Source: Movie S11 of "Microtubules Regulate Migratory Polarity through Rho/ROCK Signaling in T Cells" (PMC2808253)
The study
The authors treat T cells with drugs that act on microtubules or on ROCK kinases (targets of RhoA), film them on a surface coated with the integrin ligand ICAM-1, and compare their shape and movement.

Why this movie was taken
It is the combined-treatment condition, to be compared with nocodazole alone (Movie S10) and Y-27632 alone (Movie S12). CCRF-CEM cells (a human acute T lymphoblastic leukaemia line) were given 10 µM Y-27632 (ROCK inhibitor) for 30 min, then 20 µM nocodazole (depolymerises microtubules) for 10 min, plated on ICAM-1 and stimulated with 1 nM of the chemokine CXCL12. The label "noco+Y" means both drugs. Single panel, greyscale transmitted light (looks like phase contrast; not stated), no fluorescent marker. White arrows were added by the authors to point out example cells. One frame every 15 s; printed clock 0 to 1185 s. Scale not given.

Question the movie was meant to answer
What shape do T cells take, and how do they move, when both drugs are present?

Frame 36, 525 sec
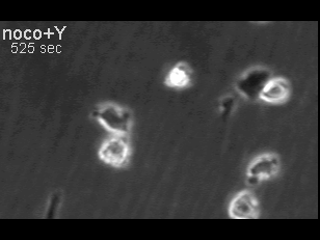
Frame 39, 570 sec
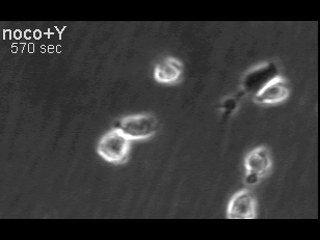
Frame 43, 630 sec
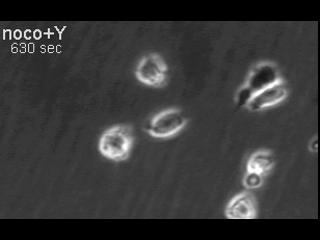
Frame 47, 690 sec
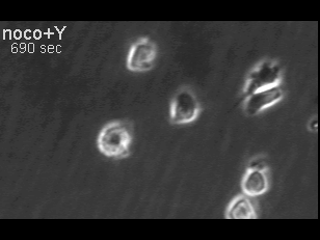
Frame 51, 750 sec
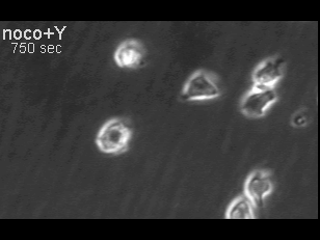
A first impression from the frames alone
A rear knob swells into the main cell body while the old body shrinks, and the cell then travels the opposite way. Seen: the cell pivots over a fixed dark knob (about 525-570 s). The knob becomes round and bright-rimmed (600-630 s) and is body-sized by 690 s, while the old body shrinks to a dark remnant and is absorbed by about 720 s. A process then emerges on the opposite side, and the cell slides past its neighbour. Inference: the cell inverts polarity by moving cytoplasm through a neck into its anchored rear, rather than turning or retracting the knob. Established: ordinary T cell turning usually moves the front or swings the uropod. Without microtubules and with ROCK inhibited, weak front-rear identity could let an anchored rear become the new cell body. A focus change or overlap of two cells is less likely, because one part shrinks as the other grows.

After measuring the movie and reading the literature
A T cell's tail becomes its main body
In two cells, one in each of two movies with microtubule and ROCK drugs both present, the small rear knob of a crawling T cell swells into the main cell body within minutes while the old body shrinks.

What could not be tested comes first. The movies carry no nuclear, cytoplasmic or uropod marker, so transfer through a neck is inferred. In the main movie projected area is not conserved: the body loses 685 px2 while the knob gains about 210, though the two measures differ in halo. The old body also brightens before it shrinks.

A migrating T cell normally keeps a front and a compact rear, the uropod, and reverses by turning. One cell here, with nocodazole and Y-27632, does otherwise. It enters with a dark knob at its trailing side. The knob stays within a few pixels at frames 22-43 while the body swings round it (several frames re-seeded by eye). From frame 40 it gains a bright rim and grows from about 5.5 to 10 px in radius by frame 48, as the old body falls from 935 to 250 px2 and is absorbed. The neighbour does not grow and the background is steady. The cell then slides down on the former rear side, but at the image edge, so its later path is not measurable.

The swap is seen in 2 cells, in 2 of 3 movies with both drugs present. In Movie S8, about nine minutes after Y-27632 was added, a rear knob spreads ruffle-like sheets and becomes the main body, leaving the old body as a trailing knob; lobe areas go 4,750 to 1,451 and 1,050 to 4,604 px2, with a similar sum. Ruffling first, and survival of the old body as a tail, occur in that cell only. S9 shows no swap. Nocodazole alone gives one short case in S10 and one partial in S8. None was seen in the control or in the single Y-27632-only cell, but cells were not systematically scored.

The best reading is a front-rear inversion into the attached rear. Cause is untested; ROCK inhibition is not required, and contractile squeezing remains a live mechanism.

The source reports frequent turning with nocodazole, attached tails that retract with both drugs, and restored stable uropods, citing S8 and S9. It does not describe this swap in the passages read. The nearest paper opened shows ROCK inhibition making neutrophil-like cells easier to reverse, and nocodazole the opposite for rear responsiveness. What is left as new is the route, rear knob to body, in two T cells. A nuclear dye and a uropod marker at 1-2 s intervals, with counts in all four conditions, would decide it.

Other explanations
1. Squeezing by contraction or bleb-like expansion of the rear, as in nocodazole cells. About 45%; a force mechanism inside the same description. For: smooth round lobe and bright constriction at frames 40-43 of the main movie, nocodazole-only cases. Against: ROCK is inhibited; ruffle-like sheets come first in the S8 cell; no return swing was seen, though the main cell soon reaches the image edge.
2. Ordinary retraction: the body crawls back over a fixed uropod. About 13%. For: halos overlap and area is not conserved in the main movie. Against: the knob widens in place while both lobes stay distinct, and S8 shows the same with a conserved sum.
3. Knob is a separate small cell or fragment. About 4%. For: partly hidden at frames 17-19, so identity needed re-seeding by eye. Against: attached before and after, one object left at the end.
4. Focus or height change as the whole cause. About 3%. The bright rim at frame 40 and the brightening body at 36-43 probably reflect height in part; the neighbour does not change.
5. Contact with the cell below steers the new front. Cannot be excluded in the main movie; S8 begins before contact (frames 81-86).

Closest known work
Nearest opened: PMC8595366 (passages). Neutrophil-like HL60 cells in channels: rear receptor stimulation can reverse polarity; Y-27632 raises the share that reverses, nocodazole makes the rear less responsive. Same: reversal made easier by ROCK inhibition. Different: imposed stimulus, confinement, drugs given singly in the passages read, no anchored knob swelling into the body. Its nocodazole result goes against the idea that microtubule loss alone frees the rear.
PMC7265309 (passages): dendritic cells with nocodazole frequently change direction in channels. Same: reversals without microtubules. Different: cell type, confinement.
PMC2808253, source (opened): turning and tail retraction.
PMC2705188 (opened): only its reference list names Paluch 2005 (shape oscillations) and Pletjushkina 2001 (oscillations after microtubule depolymerisation); originals not read. A 1989 report of periodic constriction in lymphoblasts without microtubules is recalled, not found by search, and may already cover the nocodazole-only form.
Left as new: the morphological route, rear knob to main body, in T cells with both drugs (2 cells).

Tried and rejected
Two knob trackers locked onto the black border or background and were discarded; the third needed re-seeding by eye. Both ring-radius methods failed on some frames and were read together. The whole complex could not be segmented from its neighbour in the main movie. ROCK inhibition as a requirement was rejected by 2 nocodazole-only cases. S9 frames 62-82: two lobes, but the larger leads and the rear becomes the tail, not counted. Main movie top right, frames 38-48: the rear remnant is drawn back into its cell, ordinary retraction, not counted.

